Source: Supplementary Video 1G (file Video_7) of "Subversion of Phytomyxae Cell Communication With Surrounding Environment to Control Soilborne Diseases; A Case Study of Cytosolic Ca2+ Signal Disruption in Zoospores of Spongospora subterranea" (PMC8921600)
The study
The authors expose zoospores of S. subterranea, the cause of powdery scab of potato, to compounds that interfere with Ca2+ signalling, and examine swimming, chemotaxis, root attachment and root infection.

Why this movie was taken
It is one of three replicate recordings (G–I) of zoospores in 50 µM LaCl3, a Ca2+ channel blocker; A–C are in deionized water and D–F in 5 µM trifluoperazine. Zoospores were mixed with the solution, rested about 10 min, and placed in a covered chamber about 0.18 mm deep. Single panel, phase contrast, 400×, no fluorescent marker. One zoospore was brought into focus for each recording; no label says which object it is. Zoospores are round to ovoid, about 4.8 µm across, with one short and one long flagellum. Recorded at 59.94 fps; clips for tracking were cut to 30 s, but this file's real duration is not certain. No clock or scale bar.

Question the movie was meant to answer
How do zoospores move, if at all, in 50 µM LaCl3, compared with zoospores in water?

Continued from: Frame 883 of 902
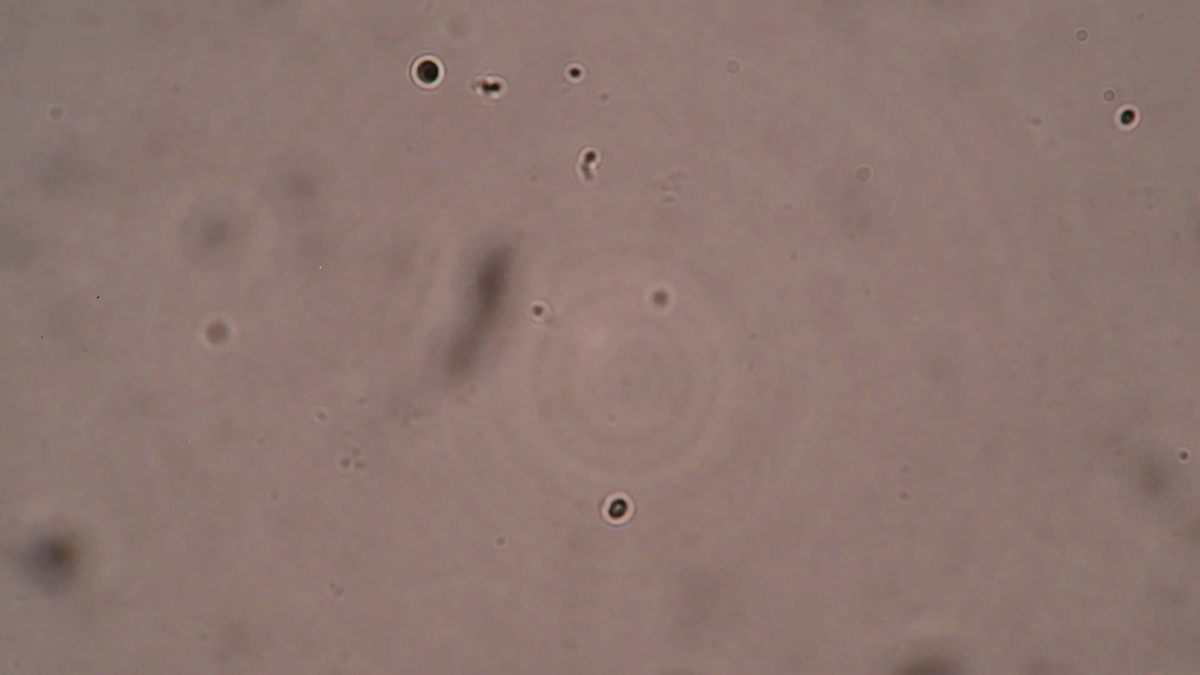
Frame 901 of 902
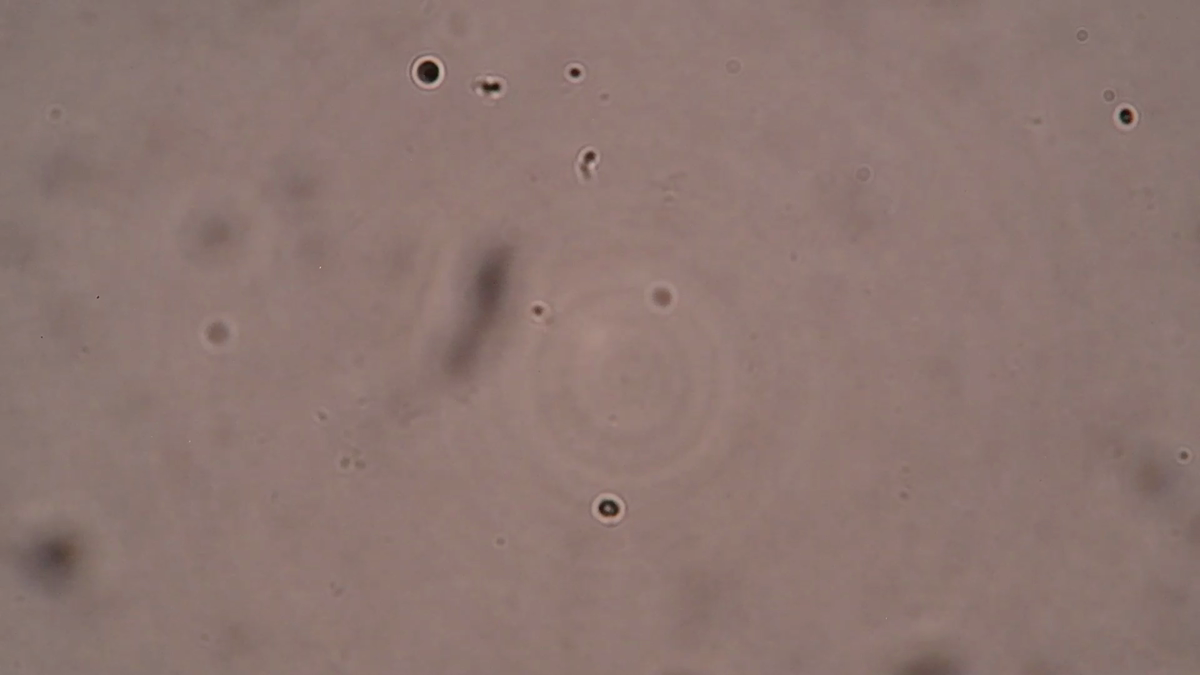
The zoospore ends its lull with a new forward turn, so the lull was again a pause. In 0.3–0.6 s its long axis swings in its usual sense by about 120 degrees, from oblique through upright and the opposite oblique to near-horizontal, against about 5–7 expected thermally. Its centre is carried along a curved path to about 0.4 of a diameter from where it was, the chord that such a turn gives on its small circle, while its neighbours barely move.

Unseen flagella are therefore probably driving one movement, a swing about the same pivot as before.

This cell thus keeps its motors working in 50 µM LaCl3 until the recording ends, but never swims away. It has made about twelve net turns about a point that has moved only some 0.2–0.3 µm, far less than a free cell would diffuse, so it is probably held there. Whether blocked Ca2+ entry causes the holding or the lopsided drive depends on comparison with water and with other cells.

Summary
The zoospore is a wall-less cell that dynein-powered beating of two unequal flagella should propel; in other flagella, Ca2+ tunes the beat (PMC4415241). Over 902 frames, 15 s at the recorded rate but more probably a 30 s clip, one likely zoospore in LaCl3 wheeled round one spot without travelling. It made about 12 net turns, all biased anticlockwise as viewed. Its centre went round once per body turn on a circle only about 1 µm in radius, with the same end outward. Turning came in spells: about two turns at the start (frames 1–83), over two (229–323), two and a half (395–489) and four (641–831). Between them it swung backward by 60–115 degrees, rocked (347–387) or lay nearly still (597–641 and 831–883). The last lull ended in another forward swing. The circle's centre moved only 0.2–0.3 µm, whereas a free cell would diffuse 2–3 µm, as the round neighbour did or more. The cell was therefore probably held close to one point while unseen flagella supplied torque.

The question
The movie answers partly. In 50 µM LaCl3 this zoospore moves actively but only turns on the spot; frames 703–757 show one and a half clear circuits, 93–143 a reversal along the same arc, and 843–883 a lull. Zoospores in the water recordings of the same set also loop, but on circles about 6–10 µm in radius, and two of the three shift their loops across the field. One goes round about once per 42 frames, close to the LaCl3 cell's rate in its active spells. The turning rate is thus similar while the path has collapsed to about a seventh of its radius. A compact body in a second LaCl3 recording likewise stays within about one body length, without clear circling. These few cells support loss of travel in LaCl3 with motors still working. They do not show how: adhesion to the glass would confine a cell by itself, and neither the flagella nor Ca2+ entry is reported here.

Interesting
First, the cell pivots about one point through turns, reversals and pauses. I am fairly confident it is held, but not of what holds it. Twelve net turns would wind up a stiff tether, so a swivelling or slipping contact, perhaps early surface adhesion, is likelier. Non-stick glass, gentle flow or a flagellar membrane dye would test this.

Second, the drive has a fixed handedness and comes in bouts, with slower back-swings when it lapses. That could be elastic recoil, or a weak reversed beat under disturbed Ca2+ control. Confidence in the pattern is high, in the cause low. High-speed imaging of both flagella, with a Ca2+ reporter if one can be loaded, in water and LaCl3 would separate them.

Third, a compact body of similar appearance near the far edge changes its outline slightly but barely moves. It could be a stopped zoospore, a cyst or debris, so responses may differ between cells. Confidence is very low. Wall and viability stains, then washing out La3+, would help.

